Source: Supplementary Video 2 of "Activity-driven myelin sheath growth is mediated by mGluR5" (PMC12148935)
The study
The authors use drugs, mutants, calcium imaging and optogenetic stimulation in living zebrafish larvae to test whether mGluR5 has a role in myelination by oligodendrocytes.

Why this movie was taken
It is the wild-type vehicle control (DMSO) in a set comparing wild types and grm5a/grm5b double mutants, with or without the mGluR5 agonist CHPG. In these drug experiments larvae (about 3 days old) were also given MS222 (tricaine), which blocks sodium channels and reduces network activity. Tg(mbp:memGCaMP7s) puts a membrane-tethered calcium indicator in myelinating oligodendrocytes; brighter means more calcium. Dorsal spinal cord, Airyscan confocal, stacks of ten planes at about 1 Hz. Single grey panel. The caption calls it output of AQuA2, software that detects calcium events and false-colours them; the first and last frames show no colour, so it is unsure whether this is the overlay or its raw-data partner (Video 1). Frame interval of the file and scale are not given.

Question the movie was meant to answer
Does the calcium signal in myelin sheaths change over time in a vehicle-treated wild-type larva, and if so where, how strongly and for how long?

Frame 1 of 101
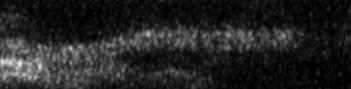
Oligodendrocytes in the dorsal spinal cord of this roughly 3-day-old larva wrap axons in myelin sheaths, and the memGCaMP7s tethered to their membranes reports calcium beside that membrane. Active axons can release glutamate onto the sheaths. mGluR5 classically couples through Gq and phospholipase C to IP3, which releases calcium from the endoplasmic reticulum; in other zebrafish studies, sheath calcium transients have been linked to sheath growth or, when long-lasting, to retraction. Tricaine should quieten the axons here, and DMSO adds no agonist, so this wild type shows what calcium signalling the sheaths keep with little neuronal drive. It is the baseline against which CHPG and the grm5a/grm5b mutants are compared.

At the start, one elongated process, most likely a sheath, carries a modest, fairly even signal along its length and fades at one end, which may be its true tip or where it leaves the imaged planes. A fainter strand runs alongside across a dark gap, probably a neighbouring sheath. The opposite end is clearly brighter, but a single frame cannot separate raised calcium from more sensor or overlapping membrane. The fine speckle within the sheath resembles detection noise rather than calcium microdomains. No discrete event can yet be assigned.

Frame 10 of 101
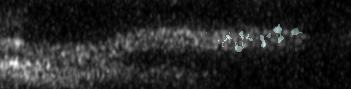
The far part of the sheath, toward its fading end, probably begins a local calcium rise. AQuA2 marks only this stretch: isolated specks appear by frame 3, enlarge into separate patches by frame 9, then by frame 10 are joined by finer marks extending back along the sheath. This settles that the movie is the overlay. In the paired raw recording of the same sheath (Video 1), the far stretch is only about 10% brighter at frames 7 to 10 than at frames 1 to 5, so the rise is real but still small, and the patchiness may reflect threshold crossing in a noisy signal rather than separate microdomains.

A build-up over several frames would suit slow release from internal stores or gradual entry, with calcium or IP3 diffusing through the sheath's thin cytoplasm; the movie cannot tell these apart. It arises without agonist and despite tricaine. The brighter opposite end only flickers and stays unmarked, favouring more sensor or overlapping membrane there.

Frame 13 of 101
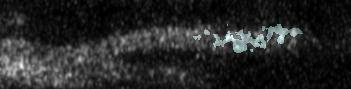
The far stretch of the sheath is probably still raising its calcium, and the rise now looks like one shared event rather than several separate microdomains. From frame 10 to 13 the marked patches widen and fuse into an almost continuous domain, all in the same false colour, which in AQuA2 usually denotes a single event. This fits a rise throughout one stretch of cytoplasm, with more of it crossing threshold each frame.

The domain also reaches back along the sheath by roughly a third of its earlier length, mostly by frame 12, after which it mainly fills in. Its outer limit stays put, as expected at a sheath tip or where the process leaves the planes. The small detached patches ahead of the main domain could reflect spreading calcium or IP3, local release, or noise. The mid-sheath and neighbouring strand neither brighten clearly nor become marked, so the response remains local and argues against tissue-wide activation or a general focus shift.

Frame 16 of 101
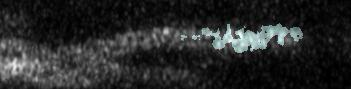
The far stretch of the sheath probably holds raised calcium, with the rise mostly consolidating in place rather than travelling. Between frames 13 and 16 the marked patches thicken across the sheath's width and close most remaining gaps, while the outer limit stays fixed. The nearer detached patch persists and joins the main domain by frame 16, which favours slow spread over noise there. A tiny new patch appears farther back at frame 15 and persists, but the advance is slight, suggesting that calcium or IP3 is being buffered, cleared or diluted as fast as it diffuses back.

If each frame is one roughly 1 Hz stack, the event has lasted over ten seconds, longer than a brief channel opening would explain and compatible with store release or sustained entry. Persistence is only moderate evidence, because AQuA2 smooths and grows events over time. The mid-sheath and neighbouring strand show only flicker, so the signal remains local.

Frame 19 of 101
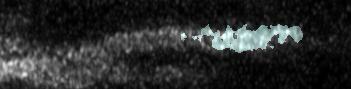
The far stretch of the sheath probably keeps raising its calcium, but the rise has stopped spreading back. Between frames 16 and 19 the marked domain fills in across the sheath, mostly in its middle at frame 19, and the mottled signal inside it looks brighter than at frame 16. That is the first hint of growing strength rather than only growing area, though the overlay's own shading could contribute.

The small patches behind the domain stay almost where they were, so the boundary has held for about three frames. A stalled edge beside a strengthening interior suggests that release or entry continues locally while pumps and buffers, perhaps helped by narrow cytoplasmic channels, keep calcium from invading the mid-sheath. A regenerative wave would be expected to keep advancing. The mid-sheath, neighbouring strand and brighter opposite end only flicker, so this remains a confined event.

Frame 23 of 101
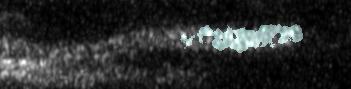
The far stretch of the sheath now reaches its strongest calcium signal. Between frames 19 and 23 the marked domain holds its length and outer limit and fills only slightly toward the far end, which alone would look like a plateau. In the paired raw recording, however, the far stretch keeps climbing to about 40% above its level in frames 1 to 5, with the largest gain close to the outer limit. The strengthening suggested at frame 19 has therefore continued, though it remains a modest rise.

Release or entry is still outpacing removal by pumps that return calcium to the endoplasmic reticulum or expel it across the membrane. A climb of roughly twenty frames is slow for a brief channel opening if frames are about 1 s apart, and suits sustained release or entry. The small patches at the back edge thicken by frames 22 and 23 without advancing into the mid-sheath, so any leakage past the boundary is slight. The bright spots at the opposite end appear at frame 21, vanish at 22 and return at 23, unmarked, which fits noise on a sensor-rich region rather than a second event.

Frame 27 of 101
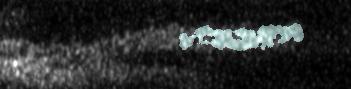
The far stretch of the sheath has probably passed its calcium peak, while its back edge slowly catches up. Its marking hardly shrinks, but in the paired raw recording the far stretch is about 10% dimmer at frames 24 to 27 than at 20 to 23, most clearly near the outer limit; the widening gap in the core at frame 27 fits this. The filled marking therefore shows that calcium is still above AQuA2's threshold, not that it is steady, and removal is starting to exceed release or entry.

At the back edge, the rearmost patch, still detached at 23, joins the main domain by a thin bridge at 24, then thickens across part of the sheath without moving appreciably into the mid-sheath. This suits a little calcium or IP3 leaking back and being cleared about as fast as it arrives.

At the opposite end, a single bright spot stays in almost the same place from frame 25 to 27, but the end as a whole is no brighter. A fixed sensor-rich membrane or a tiny, brief calcium microdomain is possible; it remains unmarked and does not spread, so a second event is unproven.

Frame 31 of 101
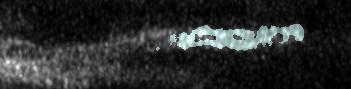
The sheath's calcium signal is starting to shift backward: the far stretch has lost roughly half of its rise, while the back edge gains. The thin bridge to the rear patch broadens by frame 29. A new small patch then appears just behind it, grows over the next two frames and almost touches the domain by frame 31, repeating the earlier pattern of detached patches that later merge. A speck farther back also persists from frame 29. In the paired raw recording the back edge brightens by nearly 10% over the preceding frames, so this advance is not only a thresholding effect. It suits calcium or IP3 slowly leaking backward, perhaps with small local releases.

Toward the far end, the marked area thins and its notches widen at frame 31, in keeping with falling calcium there. The marking over the core stays nearly full because the signal is still above threshold.

The unmarked stretch between the mid-sheath and the bright opposite end dims from about frame 28. Calcium may be falling there too, though a slight tilt of the sheath out of the planes could do this. The bright end itself is steady, and its spot is lost by frame 29 and reappears as shifting specks, favouring noise over a microdomain.

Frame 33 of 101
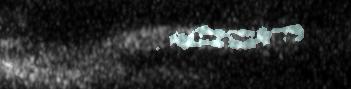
The sheath's calcium signal continues to move backward, falling below threshold toward the far end while the back edge and the membrane behind it gain. The thinning near the outer limit first seen at frame 31 continues through 32 and 33, leaving mostly a narrow strip along one side. By frame 33, gaps also widen in the core. In the paired raw recording the far stretch is well below its peak but does not drop further in these frames, so the breaking marks reflect a signal hovering near AQuA2's threshold rather than sudden clearance.

At the back edge, the detached patch joins the domain at frame 32 and persists. The unmarked sheath just behind it looks slightly brighter and fuller by frame 33, and the raw recording shows the mid-sheath recovering from its lowest level a few frames earlier. Calcium or IP3 may be leaking backward, or release may be starting farther back. Pumps may now be outpacing release or entry at the far end first, where the event also began. The stretch beside the bright opposite end is at its dimmest so far, so this is not a general brightening of the whole process.

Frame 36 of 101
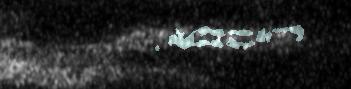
The far stretch of the sheath is losing its calcium mark, and the break-up now reaches the core. Between frames 33 and 36 the marked domain falls into pieces: a gap crosses the core at frame 34 and stays open, and the block nearer the far end shrinks and separates by frame 36. In the paired raw recording this stretch still keeps about half of its rise and changes little here, so each part is probably slipping below threshold from an intermediate level rather than clearing abruptly.

In the core, marking survives mainly as two strips along the sheath's edges. A sheath wrapped around an unlabelled axon would carry most sensor membrane there, so the slightly dimmer centre probably reflects geometry rather than two calcium domains.

The back edge holds its position and is now at about its own maximum, roughly twelve frames after the far stretch peaked. The fuller mid-sheath signal seen at frame 33 is kept. A peak that comes later farther back fits slow backward spread of calcium or IP3, or release that shifts along the sheath; simple clearance of a stationary event would not delay it.

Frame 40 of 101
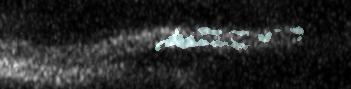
The sheath's calcium signal is now strongest behind its original site, with the far marks still breaking up while the back edge gains. From frame 36 to 39 the far strip and the two edge strips in the core lose little marking, then by frame 40 the far strip breaks into small islands and the core strips nearest it thin. At the back edge, the mottling brightens at frame 37 and stays bright, and the detached patch behind it enlarges and joins the domain by frame 40.

In the paired raw recording, the stretch around this rear edge peaks near frame 40, about a quarter above its level at frames 24 to 31 and some eighteen frames after the far stretch peaked. The unmarked mid-sheath beyond is brightening too, so the marked boundary is not a wall to calcium; AQuA2 simply does not include the weaker signal there. Backward spread of calcium or IP3, with or without local release on the way, fits this order. A slow tilt of the sheath through the imaged planes is an alternative, but its width and sideways position hardly change.

The opposite end dims at frame 39 after two brighter frames, again flicker rather than a second event.

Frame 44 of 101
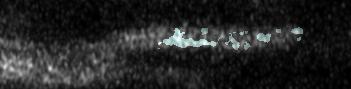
The sheath is now clearing calcium at its far stretch while the mid-sheath, unmarked by AQuA2, takes its turn. In the paired raw recording the far stretch drops close to its starting level by frames 41 to 45, whereas the mid-sheath stays raised and still inches up. The tail that had joined the domain at frame 40 detaches by frame 42 and shrinks to specks by frame 44, so the mark retreats even though the brightening has moved on behind it. In the core, one edge strip shrinks to a small patch, mostly from frame 42 to 43, and the other shortens and separates from the fragments beyond it by frame 44.

The block near the back edge keeps its bright mottling, while a few islands toward the far end barely change. Calcium may linger there because release or removal differs locally, but noise around AQuA2's threshold could also leave such remnants. At about 1 s per frame, marking has declined for over ten seconds, probably too slow for GCaMP7s unbinding alone, suggesting gradual pumping or waning release. Bright spots at the opposite end change place between frames, so there is still no second event there.

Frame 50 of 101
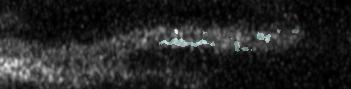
The marked part of the sheath keeps shrinking, but the calcium signal has probably not ended: the unmarked mid-sheath is at its peak. In the paired raw recording it stands about 30% above its level at frames 24 to 31, roughly twenty-four frames after the far stretch peaked. The stretch beyond it, toward the bright opposite end, also begins to brighten by frame 50. The order far end, back edge, mid-sheath looks like a slow wave moving back along the sheath, though a slow change in how the process lies in the planes is not excluded.

The last strong marked block, near the back edge, narrows across the sheath rather than shortening along it. The marking that bridged the sheath thins at frame 46, breaks by 47 and leaves an isolated spot; the rest becomes a thinner strip along one edge by frame 50. Fragments in the core shrink too, mostly from frame 48, while one island farther out persists.

Exposed membrane on the opposite edge still gives grey signal but is almost unmarked, so edge geometry alone cannot explain what survives. Calcium may linger in a cytoplasm-rich channel on one side, though noise near threshold could favour one edge. The neighbouring strand stays unmarked and near its usual brightness.

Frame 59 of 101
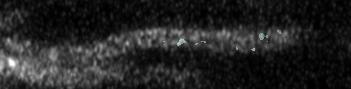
The sheath's marked event is almost over, while the calcium-dependent brightening has reached the unmarked stretch nearer the bright opposite end. That stretch is now about 40% brighter than at frames 32 to 40, visible as fuller grey signal, and comes after the far stretch, back edge and mid-sheath in turn. At about one sheath-width every four to five frames, the spread is slow enough for calcium or IP3 passing along thin cytoplasm with repeated local release, but this is a guess from weak signals.

The last marked block, near the back edge, goes below threshold in steps. Its strip splits at frame 51, shrinks to small patches by 53, holds through 57, then is mostly specks by 59. A core fragment briefly enlarges at frame 53 before shrinking again, so late regrowth this small is more likely threshold noise than renewed release. The far island, steady until 57, also shrinks by 59. The paired raw recording puts the far stretch well below its peak, though slightly above its starting level. At about 1 s per frame, the marked event lasted nearly a minute.

At the opposite end, a compact spot appears at frame 57 and is brighter in nearly the same place at 59. It could be a brief microdomain, but it is unmarked and noise remains possible.

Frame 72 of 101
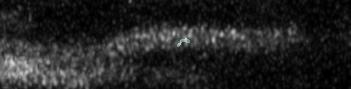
The sheath has now all but ended its calcium event. In the paired raw recording the far stretch dims by about another fifth after frame 63 and settles at or just below its opening level, about a third below its peak. The earlier rise was therefore modest but clear, on top of substantial resting fluorescence. The brightening nearer the opposite end also fades, by about frame 67, which is the order expected if a slow wave has passed back along the sheath and been cleared by pumps.

The far island is reduced to specks at frame 61 and these disappear by about frame 70, leaving one small patch near the former back edge. That patch changes shape but neither spreads nor steadily shrinks through frame 72. It could be a small pocket where release or entry still balances removal, but membrane hovering near threshold would look the same.

At the opposite end, the compact spot from frame 59 is gone by frame 61, so any microdomain there was brief. The bright end as a whole is steady through frame 72. The neighbouring strand dims at 71 and 72, so a small focus change may contribute, but a field-wide one would have dimmed the bright end too.

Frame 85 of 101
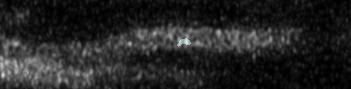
The far stretch of the sheath probably raises its calcium again, more weakly and without being marked by AQuA2. Its grey signal climbs from frame 73, is about a fifth above frames 64 to 73 by frame 76, and stays there through frame 85. This second rise covers the far stretch and former back edge almost together rather than spreading visibly, and is roughly half the size of the first. The mid-sheath and the stretch toward the opposite end are not raised with it, and the bright end is steady, so bleaching or a field-wide focus shift does not explain it; a local tilt through the planes could.

The surviving patch near the former back edge thickens and becomes more compact by frame 85, at the same spot on one edge. It is only slightly brighter than the membrane around it and grows while the whole stretch brightens, so it probably shows where this wider rise crosses AQuA2's threshold, or the tail of the first event, rather than an isolated pocket with its own calcium source.

At the opposite end, brightness only flickers, and the neighbouring strand is visible again by frame 81. Neither suggests a calcium event there.

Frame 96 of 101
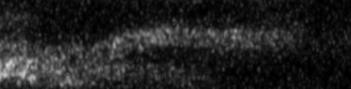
The sheath now dims along most of its far half, and the last marked patch near the former back edge goes with it. The patch thins by frame 87, shrinks to a compact bright spot at 89 and is gone by 91, with no marking through 96. Over the same frames the grey signal of the far stretch falls by about 30%, starting near frame 88, and the former back edge follows. The weak second rise has therefore ended, and the patch probably disappeared because the surrounding signal fell below threshold rather than because a private calcium source stopped. The overlay makes the spot at 89 hard to read as a real flare.

By frame 96 the far stretch is dimmer than at the opening. Calcium may have fallen below its earlier resting level, or the sheath may be leaving the planes slightly; bleaching alone is unlikely because the opposite end has lost only about a tenth since the start.

If frames are about 1 s apart, the sheath kept one marked event going for nearly a minute over most of its area, and about a minute and a half including the patch. It did so without agonist and under tricaine, but nothing here shows whether mGluR5 drove it. The opposite end and neighbouring strand only flicker.

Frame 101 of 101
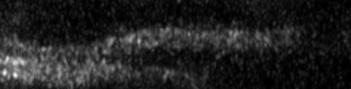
The far stretch of the sheath ends at its dimmest, with no part marked again. Its grey signal slips further over frames 97 to 101, to about a quarter below its level in frames 1 to 5, so the dimming seen at frame 96 was part of a lasting fall. Calcium may now be lower than when recording began, which would mean the opening frames were not a true baseline. A small tilt out of the planes could also contribute, but the bright end and neighbouring strand do not dim with it.

At the opposite end, a compact spot flares at frame 97, is weaker and slightly shifted at 98, is lost at 99 and 100, then returns close to its first place at 101 beside a second spot. Recurrence there favours sensor-rich membrane sampled noisily, though very brief calcium microdomains remain possible. The neighbouring strand looks a little clearer than at frame 96, within its usual flicker.

This wild-type sheath therefore showed one slow, modest, marked calcium event that probably spread back along the sheath, then a weaker unmarked rise, without agonist and under tricaine. Their source is unresolved, and mGluR5's part can be judged only against the CHPG and mutant movies.

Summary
Oligodendrocyte sheaths wrap axons, and their calcium can rise by store release or entry through membrane channels, then fall as pumps clear it. In this wild-type larva, AQuA2 marked one event in the far stretch of a probable sheath. Patches appeared at frame 3, fused by frames 10 to 13 and formed a nearly filled domain around frames 19 to 23. The paired raw recording (Video 1) shows the far stretch peaking near frame 22, about 40% above its opening level, half reversed by frames 27 to 40 and near its start by 41 to 45. The peak came later farther back: about frame 34 at the back edge, 40 just behind it, 46 in the unmarked mid-sheath and 55 to 60 nearer the opposite end. Only scattered marks remained at frame 59, and one small patch until about frame 90. The far stretch brightened again, unmarked, by about a fifth from frame 75 to 87, then dimmed below its opening level. If each frame is one roughly 1 Hz stack, the marked event lasted nearly a minute. This suits sustained release or entry with slow spread, but the source is unresolved.

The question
Partly answered. Sheath calcium probably changes. Where: first in the far stretch, then weakly and probably in sequence along the rest of the sheath; the bright opposite end and neighbouring strand show no comparable event. Frames 1, 22, 36, 46, 59, 80 and 101 show the start, far-stretch peak, break-up of the marks, mid-sheath peak, near-loss of marks, second rise and final dimming. How strongly: about 40% in the far stretch, a quarter to 40% farther back, and a fifth in the second rise. In the CHPG wild-type raw movie of the set, one sheath roughly tripled within about five frames, so this vehicle event is weaker and slower, but that is one sheath each. How long: tens of frames at each place, with the frame interval unstated and AQuA2's marks depending on threshold and smoothing. One sheath under tricaine and DMSO gives a baseline example, not an event rate, and cannot show whether mGluR5 was involved.

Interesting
First, the peak moved back along the sheath at about one sheath-width every four to five frames. Calcium or IP3 may spread with repeated local release, or release sites may fire in turn. Confidence is moderate for the order, low for the cause, because a slow tilt of the sheath through the planes could imitate it. A calcium-insensitive membrane marker recorded alongside, with store-release and entry blockers, would test this.

Second, AQuA2's mark ended where the measured brightening did not, and missed the second rise. The apparent boundary is therefore probably a detection limit rather than a barrier to calcium. Confidence is moderate. Re-analysis with lower thresholds and traces by position across many vehicle sheaths would show how common such weak events are.

Third, the far stretch ended about a quarter dimmer than it began, while the bright end lost only about a tenth. Calcium may have been slightly raised at the start, or the sheath may have shifted in depth. Confidence is low. Longer recordings with a reference marker would separate these; the small late patch is probably a threshold tail of the same changes.

